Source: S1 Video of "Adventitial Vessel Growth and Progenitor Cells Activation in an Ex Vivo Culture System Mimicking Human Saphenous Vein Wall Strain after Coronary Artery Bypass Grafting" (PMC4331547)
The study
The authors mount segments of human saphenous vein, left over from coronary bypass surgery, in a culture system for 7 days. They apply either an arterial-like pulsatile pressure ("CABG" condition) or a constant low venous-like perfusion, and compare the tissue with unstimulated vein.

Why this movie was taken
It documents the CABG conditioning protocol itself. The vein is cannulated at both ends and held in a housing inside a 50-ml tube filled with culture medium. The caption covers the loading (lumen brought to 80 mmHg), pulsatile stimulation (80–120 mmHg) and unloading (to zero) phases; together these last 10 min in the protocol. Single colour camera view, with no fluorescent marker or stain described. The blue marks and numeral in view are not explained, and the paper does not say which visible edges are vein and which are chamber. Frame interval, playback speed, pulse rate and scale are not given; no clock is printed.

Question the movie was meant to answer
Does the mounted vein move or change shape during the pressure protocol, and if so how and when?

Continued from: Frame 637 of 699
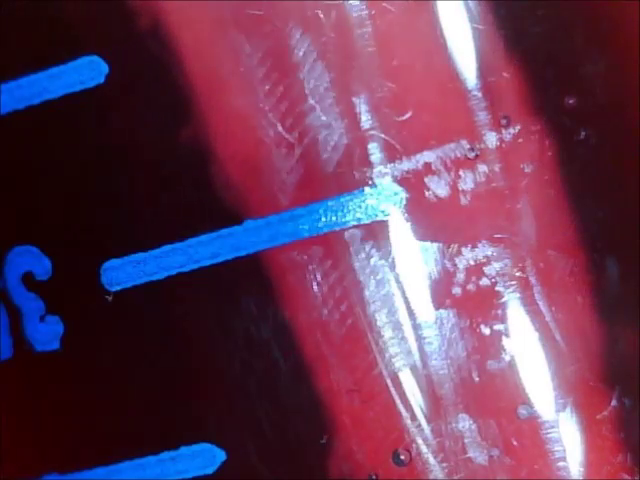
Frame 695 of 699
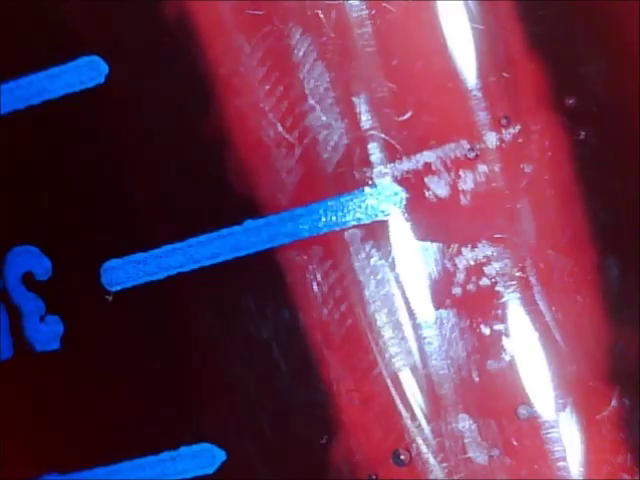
The vein finishes its recoil in the first half of this interval and then stops, probably because luminal pressure is approaching zero and elastin has taken back most of the stretched length. Its upper stretch swings farther from the numeral while its lower end moves much less, and the segment comes back to nearly the tilt it had before loading. The adventitial tuft again moves with the wall.

The near edge travels somewhat farther than the far one, but that reflects the loss of tilt: measured across its own axis, the mid-length of the vein keeps its width, so narrowing is not shown. Neither collapse nor a new fold is visible; the thick, muscular wall probably helps the vein keep its outer form, but its lumen is not visible.

Overall, the vein swung sideways with loading, swayed slightly and regularly about that position during stimulation, and swung back with unloading, as expected of a largely elastic wall following its pressure. Slow viscoelastic recovery may continue, and complete return or microscopic damage cannot be judged.

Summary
The cannulated saphenous vein behaves as a pressurised tube whose elastin, collagen and smooth muscle balance luminal pressure. During loading (frames 59–235), its upper stretch swung sideways by about a third of the vein's width while the lower end in view moved about a third as far. Most of this was over by frame 139; the vein then slowed and stopped. The visible stretch tilted by about 10 degrees with little change in curvature, so it is probably one limb of a bow: pressure lengthened the wall between its fixed ends until it buckled, as described in other vessels (PMC8414815). Stiffening by straightened collagen would explain the slowdown. During stimulation (fully visible about 295–497), the vein held that position but swayed slightly through about six regular cycles, each about 33 movie frames long, without drift. Title cards hid the tissue at the start and at both breaks (about 237–279 and 499–541). Unloading began with the vein still displaced (549–557). It then swung back, slowly and then faster, and settled by about frame 661, as expected if elastic recoil shortened the wall. Its pale upper surface turned deep red again, probably because more medium covered it. Real time, pressure at each moment and cell signalling cannot be read.

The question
Largely answered. The vein clearly moves: it swings sideways and tilts during loading (59 to 139, slight further swing to 219), pulses during stimulation (295–497) and swings back during unloading (557 to 637 to about 661). Tube marks stay still within each phase, so the vein moves rather than the camera; between phases the view shifts by an amount equal to about 1.5% of the vein's width. Each pulse moves both edges the same way by about half a per cent of the vein's width, roughly 2% of the loading swing, so it is sway rather than visible distension. Widening is not shown: the width across the vein's own axis falls by a few per cent on loading and rises again on unloading, probably because tube magnification changes as the vein nears the wall. Lengthening and the out-of-view bow are inferred, not measured.

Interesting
1. *The bow may load the wall unevenly.* Bending would stretch the outer side more than the inner, perhaps giving cells around the circumference different mechanical signals. The sideways swing is clear; where the vein curves and what its cells sense are guesses. Test: view the whole length, track surface markers from two angles, vary axial pre-stretch, and compare cell responses on the two sides.

2. *Recoil looks nearly complete, but not quite.* At frame 695 both edges lie slightly closer to the numeral than at 59, by about 5% of the loading swing after allowing for the shift in view. This could mean viscoelastic lag, residual pressure, cannula slip or lasting matrix rearrangement. Confidence is low to moderate in the offset, because the changed view could add parallax, and low in its cause, partly because frame 59 may not be at zero pressure. Test: record pressure and shape through repeated cycles and a long rest with a fixed camera.

3. *The pulse is regular but very small.* Going from 80 to 120 mmHg is half as large a rise as the nominal loading step, if that starts from zero, yet the sway is only about 2% of the loading swing. Confidence in the rhythm is high, because both edges and a spot on the wall share it and the tube marks do not. A stiff, collagen-loaded wall is plausible; weak pulses at this stretch, contact with the tube, or motion passed on through a cannula would look similar. Test: synchronise high-speed imaging or ultrasound with luminal pressure, before and after relaxing smooth muscle.

